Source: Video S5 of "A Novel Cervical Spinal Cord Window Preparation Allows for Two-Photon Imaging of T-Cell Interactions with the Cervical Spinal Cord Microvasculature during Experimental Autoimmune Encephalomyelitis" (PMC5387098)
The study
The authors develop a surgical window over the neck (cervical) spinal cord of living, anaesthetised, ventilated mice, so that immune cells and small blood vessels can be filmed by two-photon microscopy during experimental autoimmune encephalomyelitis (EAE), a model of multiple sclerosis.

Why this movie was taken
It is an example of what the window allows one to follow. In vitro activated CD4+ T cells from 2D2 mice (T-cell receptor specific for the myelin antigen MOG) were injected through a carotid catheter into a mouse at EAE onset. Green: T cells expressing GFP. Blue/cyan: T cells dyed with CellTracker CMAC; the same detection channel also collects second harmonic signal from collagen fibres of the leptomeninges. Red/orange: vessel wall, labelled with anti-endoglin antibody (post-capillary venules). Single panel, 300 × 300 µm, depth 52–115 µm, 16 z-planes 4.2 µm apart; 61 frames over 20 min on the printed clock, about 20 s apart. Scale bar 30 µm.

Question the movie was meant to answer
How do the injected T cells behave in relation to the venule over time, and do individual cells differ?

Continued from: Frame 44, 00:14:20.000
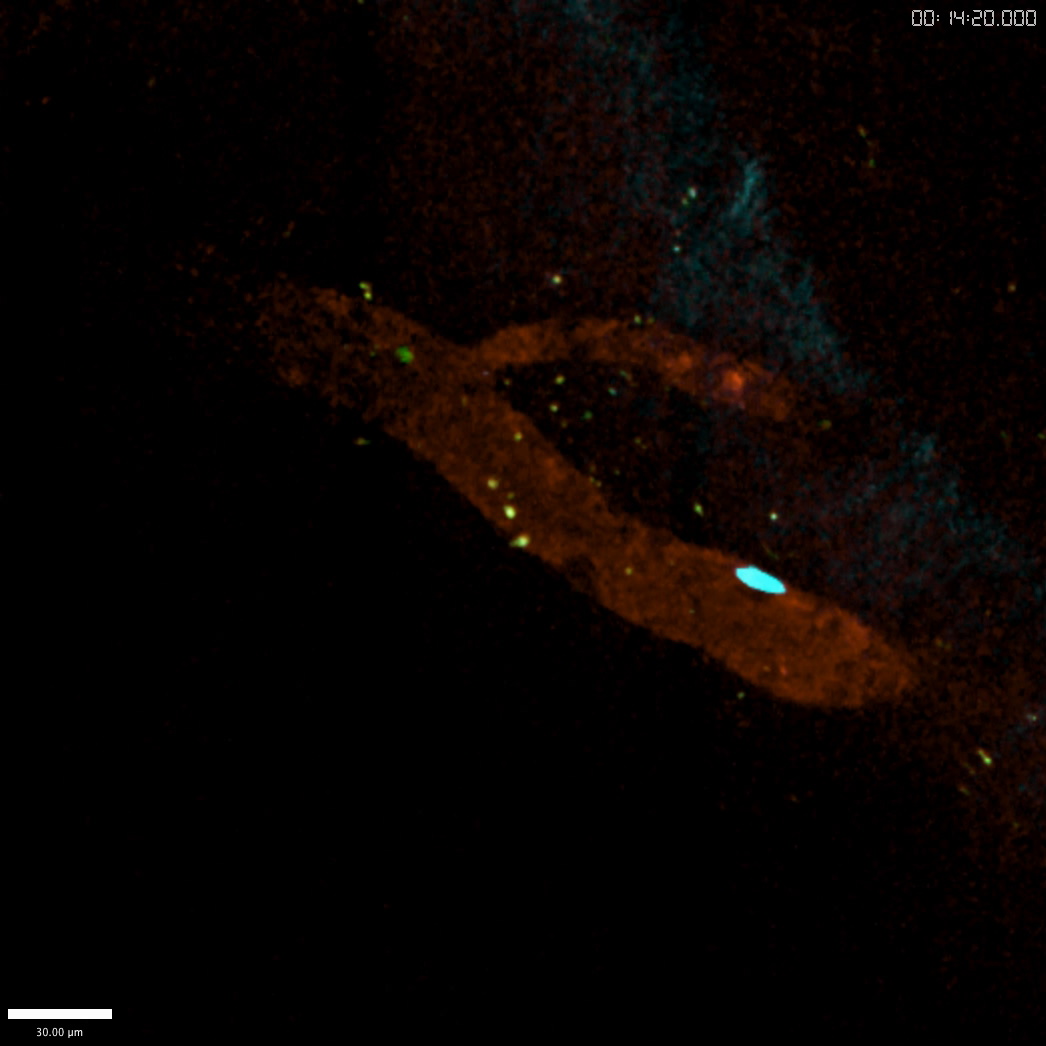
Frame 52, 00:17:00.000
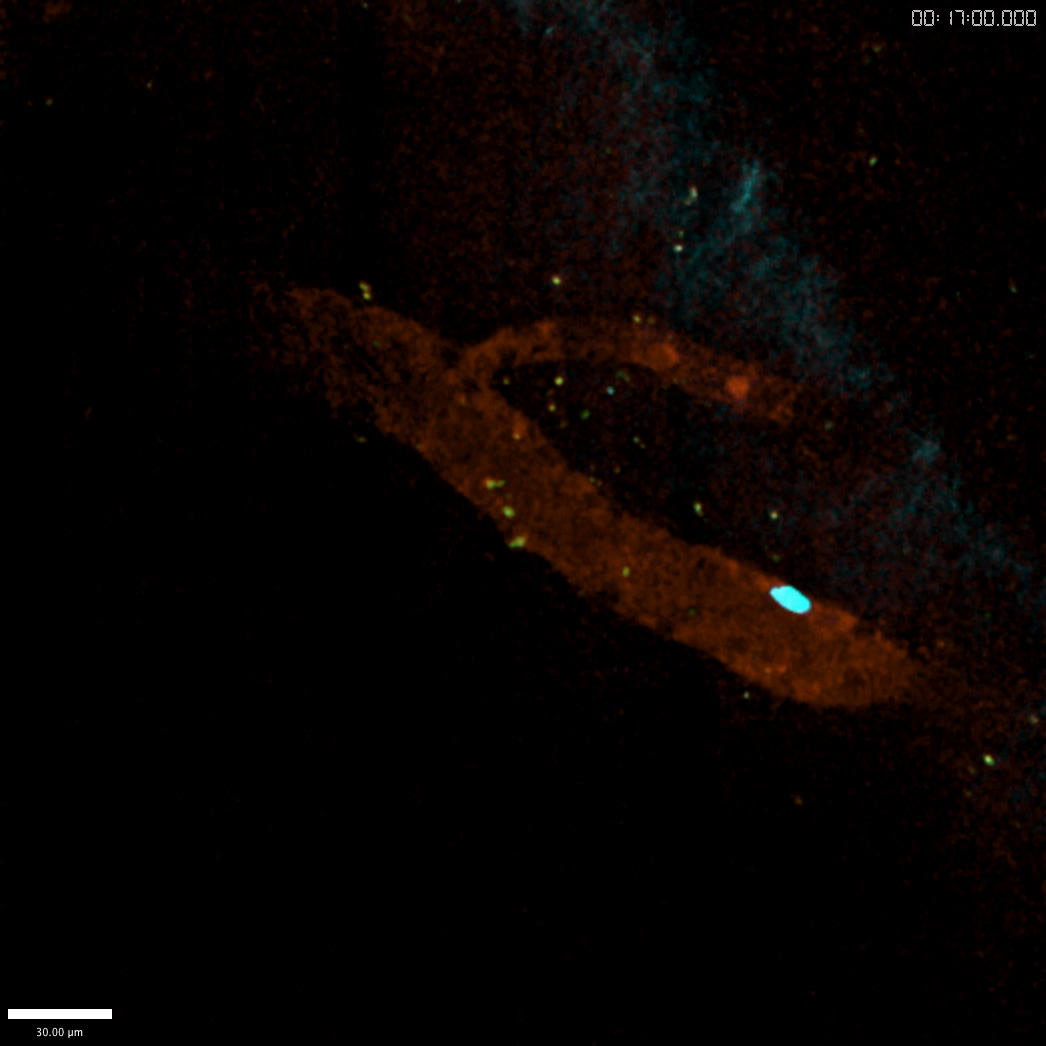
The CMAC T cell keeps crawling along the venule wall facing the collagen, more slowly but without a long stop or visible crossing. It gains about 10 µm in 160 s (roughly 4 µm/min, down from 6), still away from the junction. It shortens from about 15 µm to a compact 11–12 µm by 00:15:40, stretches again by 00:16:40, then shortens once more. These modest changes, all roughly along the vessel axis, suggest that one actin-driven front now dominates, unlike the earlier T-shaped probing. Integrin contacts probably form at the front and release at the rear.

Its position at the edge of the endoglin outline did not lead to exit: the whole cell lies just inside the outline at the end, so that was probably crawling along the side wall.

The GFP cell is gone by 00:14:40 and no T cell clearly replaces it on the trunk. Whether it was swept off or left the sampled depth stays open, but its brief stay contrasts with the CMAC cell's 17 min of sustained adhesion.

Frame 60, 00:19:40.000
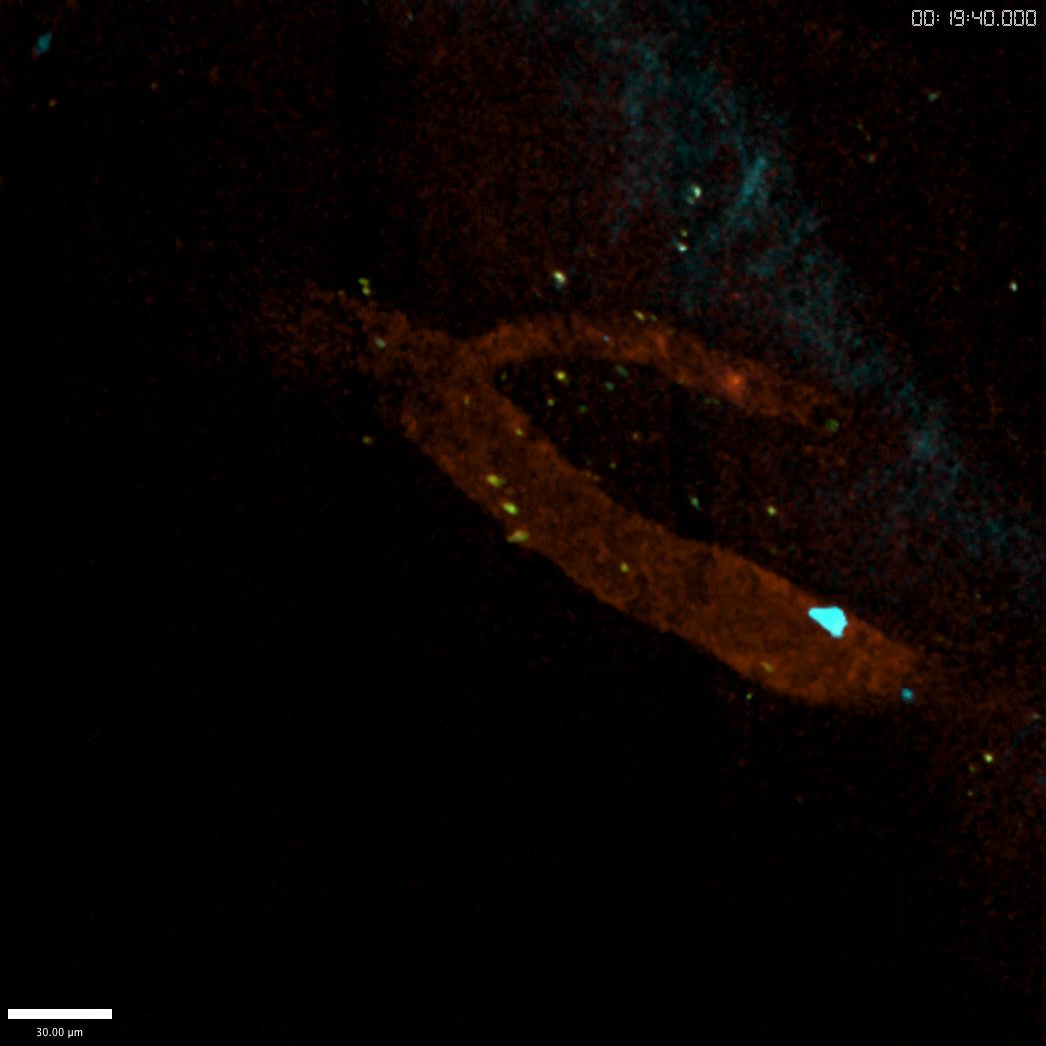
The CMAC T cell keeps crawling away from the junction, then pauses and broadens its front. It gains about 13 µm in 160 s (roughly 5 µm/min), but unevenly: it creeps as a smooth oval until 00:18:20, moves faster until 00:19:20, then hardly advances by 00:19:40. It ends wedge-shaped, with a broad front about 8 µm wide and a narrow rear toward the junction. Actin is probably spreading the leading edge sideways, as in the earlier T-shaped probing, so this could precede a turn or another advance. It remains inside the endoglin outline, so crossing is not shown.

No GFP cell returns. A 3 µm CMAC-channel spot by the opposite wall at 00:19:40 is too small to call a T cell; a similar spot appears far from the venule.

The cells thus differ: the CMAC cell has stayed attached for nearly 20 min, crawling nearly 100 µm, probably upstream, while both GFP visits were brief.

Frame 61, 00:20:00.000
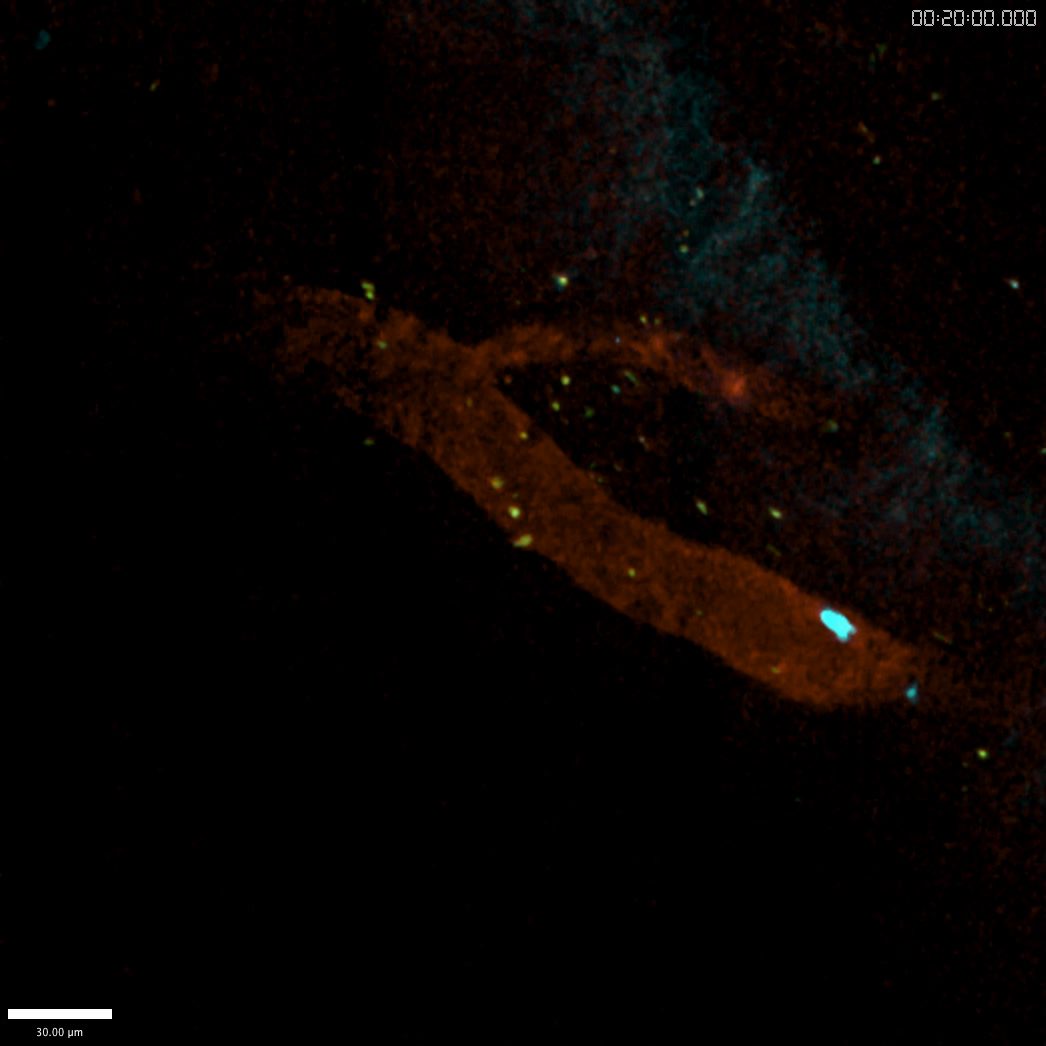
The CMAC T cell holds its place and withdraws its broad front, so the spreading at 00:19:40 led to neither a turn nor an advance within this interval. It narrows from a wedge about 8 µm wide to an oval about 6 µm wide and 11–12 µm long, aligned roughly with the vessel axis. Its small shift nearly matches that of neighbouring static specks, leaving about 1 µm or less of real movement. Actin at the spread edge has probably retracted while integrin contacts keep the cell anchored, although the side branch fades at the same time, so a change in sampled depth could contribute.

The small CMAC spot by the opposite wall persists and moves with the tissue, so it is held there rather than carried by blood; a fragment or the edge of a deeper or shallower cell both fit.

The movie ends with the crawler still inside the endoglin outline and no GFP cell on the venule: sustained crawling without demonstrated crossing, against brief GFP visits.

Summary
In EAE, circulating T cells enter the spinal cord mainly through inflamed post-capillary venules. Other work shows that α4β1–VCAM-1 supports their capture and arrest, while LFA-1–ICAM binding supports polarization and crawling. Here, one CMAC T cell and one GFP T cell start within the endoglin outline, probably adherent, and reshape with little travel until about 00:01:40. The CMAC cell then crawls away from the branch junction to the wall facing the collagen. It probes sideways near 00:05:20, slows near 00:09:00, resumes by 00:11:40 and keeps one dominant front for much of the later period. Corrected for tissue drift, its net displacement over 20 min is about 100 µm, averaging 5 µm/min, close to the 4 µm/min reported for T cells crawling on brain endothelium in vitro (PMC3560242). Repeated extension and shortening suggests actin-driven protrusion with integrin turnover. The first GFP cell rounds, slips about 12 µm toward the junction and disappears by 00:03:40. A second CMAC body moves about 12 µm toward the junction between 00:09:40 and 00:10:20, then vanishes. Another GFP visit lasts from 00:13:00 to 00:14:20 and includes a hop of about 15 µm beyond the junction. The crawler ends still inside the outline.

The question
The movie answers partly. T cells do differ: the CMAC cell stays on the venule throughout and crawls steadily (00:00:00, 00:04:20, 00:11:40, 00:17:00 and 00:20:00), while the GFP cells hold briefly, slip and vanish (gone by 00:03:40; 00:13:00 to 00:14:40), as does the second CMAC body (00:09:40 to 00:10:40). Crawling and pausing are clear. Detachment is probable, since leaving the sampled depth would look similar. No cell visibly crosses the wall, but this view cannot separate a luminal cell from one just outside the endothelium, so crossing is neither shown nor fully excluded. With so few cells, the movie shows that behaviours vary, not how common each one is.

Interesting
The crawler moves opposite to both GFP slips and to the second CMAC body. If blood carried those, the T cell crawls upstream, as encephalitogenic T cells do on inflamed spinal cord vessels (PMC3560242); in other systems this depends on LFA-1 binding ICAM-1 (PMC10651737). Confidence is moderate. A plasma tracer or flowing beads would give flow direction, and blocking LFA-1 would test the mechanism.

The long crawl is by a CMAC cell and both GFP visits end in slips, but a second CMAC body is also lost quickly, so the label does not cleanly separate the behaviours. Activation or integrin state of each cell, or chance, could explain them. Confidence in any population difference is low. Counting many cells, with the labels swapped between matched cultures, would test it.

Rounded endoglin-channel foci, a few micrometres across, lie on the side branch: one stands out from about 00:11:20 and remains at 00:20:00, joined by a fainter one at 00:17:00. They could be endothelial cell bodies, local antibody uptake or labelled perivascular or intravascular leukocytes. The foci are fairly certain but their identity is not, and changing depth may have revealed them. An isotype control with endothelial nuclear and macrophage markers would distinguish these.

